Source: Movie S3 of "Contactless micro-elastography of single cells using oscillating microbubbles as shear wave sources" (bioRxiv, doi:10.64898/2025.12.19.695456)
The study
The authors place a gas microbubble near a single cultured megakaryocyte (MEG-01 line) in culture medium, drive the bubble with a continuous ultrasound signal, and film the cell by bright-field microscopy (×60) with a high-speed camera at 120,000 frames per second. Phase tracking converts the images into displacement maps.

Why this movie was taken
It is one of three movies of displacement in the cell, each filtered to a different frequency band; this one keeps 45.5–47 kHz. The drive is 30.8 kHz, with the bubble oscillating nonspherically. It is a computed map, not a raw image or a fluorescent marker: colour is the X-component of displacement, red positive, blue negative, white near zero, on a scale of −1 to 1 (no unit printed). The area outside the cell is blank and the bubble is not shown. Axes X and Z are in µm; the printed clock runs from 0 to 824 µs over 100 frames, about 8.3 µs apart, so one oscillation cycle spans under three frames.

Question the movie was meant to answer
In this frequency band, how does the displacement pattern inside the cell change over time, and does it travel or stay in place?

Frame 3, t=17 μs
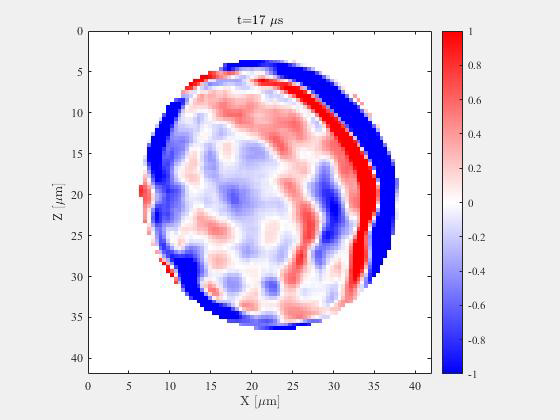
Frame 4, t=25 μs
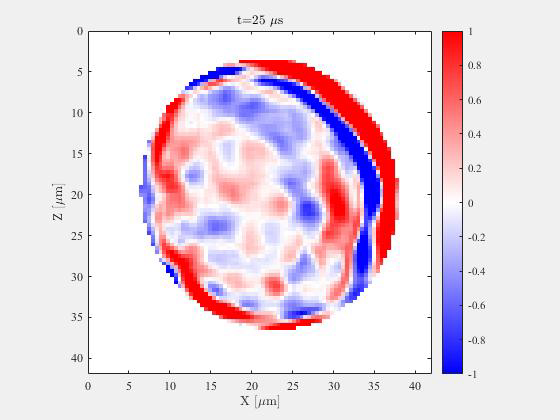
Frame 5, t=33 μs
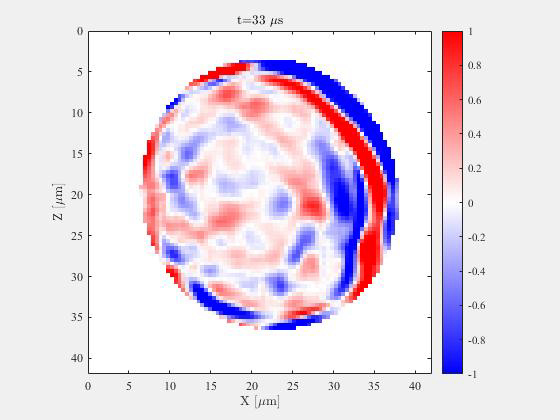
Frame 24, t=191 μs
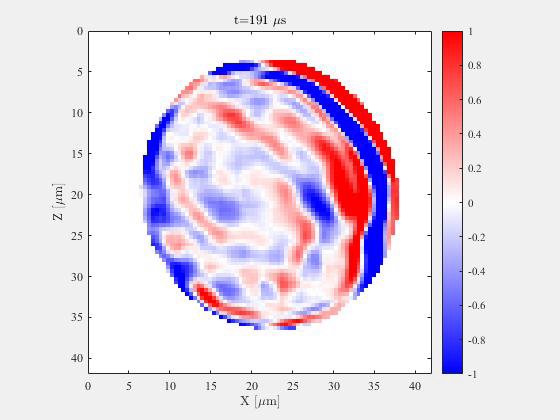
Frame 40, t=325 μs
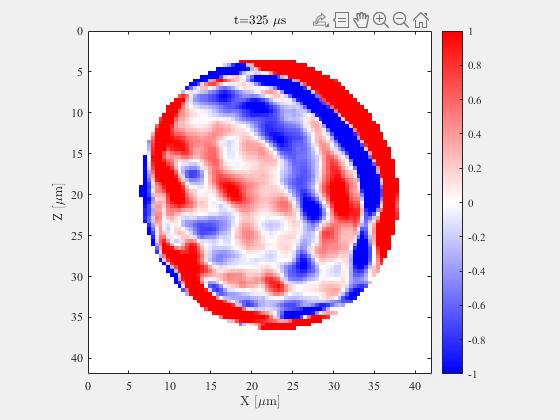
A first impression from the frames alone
The cell's motion slowly slips in phase: 31 frames per 12 cycles fits better than 13 frames per 5 cycles, so it may not be locked at 1.5 times the drive. The notes treat frames 13 apart (108 µs) as repeats. That holds over one interval but seems to fail over several. Frames 3, 29, 55, 68 and 94 are all multiples of 13 apart. At frame 3 the high-X rim and most of the low-X flank move negative. At 29 a thin positive rim appears, which is thicker at 55 and 68, and by 94 positive motion also enters the low-X flank. Frames 1 and 66 (65 apart) have mostly opposite centre motion. Sets 31 apart look much more alike: 26/57/88, 40/71, 43/74, 49/80. Twelve cycles in 31 frames at the stated 120 kHz is about 46.45 kHz. Exactly 1.5 times 30.8 kHz is 46.2 kHz, which would slip only about 0.035 cycle over 91 frames; the slip by eye looks several times larger. Inference: the bubble shape mode may run slightly off half-frequency lock, two close lines may beat inside the band, or phase may drift as the mode builds. Rounding of the drive frequency, frame timing or the filter could also explain part. The printed clock implies about 8.32 µs per frame, slightly under 1/120,000 s, so timing needs checking first.

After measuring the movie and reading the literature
Apparent timing slip is mostly a filter edge effect
In the filtered map of one cell the vibration seems to slide slowly out of step with the ultrasound, but the paper's unfiltered trace from one point of that cell shows it staying in step, so the slide is most likely made by the narrow frequency filter at the start of the recording.

A bubble driven hard enough changes shape at half the drive frequency, and the cell beside it should then move at 1/2, 1 and 3/2 of the drive. The first reader saw that the 3/2 map does not repeat as exact locking predicts and suggested that the bubble may have slipped its lock.

The observation holds in this one cell. Frames 31 apart correlate at 0.93 and 62 apart at 0.82, while repeated 13-frame steps decay to 0.05 by 91 frames. Measured against the drive movie, the 3/2 motion gains 0.16 cycle, in 8 of 8 sectors. The 15 kHz movie gains 0.13 cycle; the drive movie gains none. But the gain slows while amplitude doubles. That is a start-up transient, not a frequency offset.

The decisive test, the same phase fit on the unfiltered full field, cannot be run. What is available is one unfiltered trace, Fig. 2E, from one point at the left rim. I digitised it. At zero lag it matches the late movies there in all three bands, although a few other lags fit equally well. Its half-drive line lies within 0.0002 cycle/frame of exact locking, and its 3/2 line agrees with locking within error. Imposing the movies' slow start makes the fit worse in 140 of 140 rim pixels, though only 8 of those are unsaturated. Against my reading, the 15 kHz amplitude does rise by about 15%, two standard errors, without a phase change. The trace also shows that the drive frequency read from the filtered movie is about 0.2% low, which accounts for nearly half of the 3/2 slip. The printed spectra, by my reading, peak at 0.500 : 1 : 1.500.

Simulation supplies a possible mechanism. Locked, constant tones passed through a Fourier band-pass with the printed bands show, at the record's edge, the same rising amplitude and slowing phase in S1 and S3 and almost none in S2, within 0.05. The filter and record length are not stated, I chose the length by a scan, and only about 3% of combinations fit well. The mechanism is therefore inferred, not shown.

One thing is left over. The early 15 kHz pattern shares under a fifth of its variance with the late one, and a fixed pattern with a filter edge does not give this. Practically, frames 1-4 of Movie S1, which match Fig. 3E, lie in the affected stretch, so wave direction is better read from later frames. I did not test whether the published speed changes.

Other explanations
1. Shape mode off half-frequency lock at constant detuning: against it, the slip decelerates, and the unfiltered offset for the half-drive line excludes 0.001; about 2%. 2. Real build-up or phase settling of the bubble mode: fits the slowing phase, rising amplitude and the shared slip of S1 and S3 (their difference after removing the drive drifts 0.03 cycle). At the traced point the 15 kHz amplitude rises about 15% at most with no phase change, far less than the map; elsewhere in the cell it is untested; about 12%. 3. Two close lines beating: no second line is visible in the printed spectra, resolution limited; about 3%. 4. Frame-clock error: cancels in ratios between movies; explains only the 8.32 us step. 5. Colour saturation: excluded pixels, unlikely. 6. Reflecting filter edge: the conjugate pattern it predicts adds almost nothing (S1 R2 0.128 to 0.142, S3 0.516 to 0.519). 7. Causal Butterworth filter: would also make S2 grow from near zero, which it does not.

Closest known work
Nearest opened: PMC3391960 (passages read), a commentary on filter artefacts in electrophysiology. Same: filters distort onset and phase, and forward-backward filtering can add artefacts at signal boundaries. Differs: no kHz displacement maps, and no false detuning of a subharmonic. PMC11999868 (passages read): ultrasound-driven microbubbles form stable half-frequency shape modes by Faraday instability. Same: half-frequency response is expected. Differs: MHz drive, no displacement field inside a cell, no phase-slip test in the passages read. What is left as new is only the application to this recording. PMC13594964 and PMC13690292 were seen only as search results, not opened.

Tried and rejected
Constant detuning (phase not linear). Reflecting filter edge. Causal Butterworth filters. A scan with the drive fixed at the S2 value gave only a fair match (rmse up to 0.12). A first fit of the unfiltered trace with that same drive left large residuals (0.092) and a weak apparent offset of about 0.0005-0.001; both vanished once the drive was fitted. Leakage of the drive pattern into S1 as the cause of the pattern change: not reproduced. The first version of the unfiltered test used whole-cell envelopes; repeated with each rim pixel's own envelope, the result held.

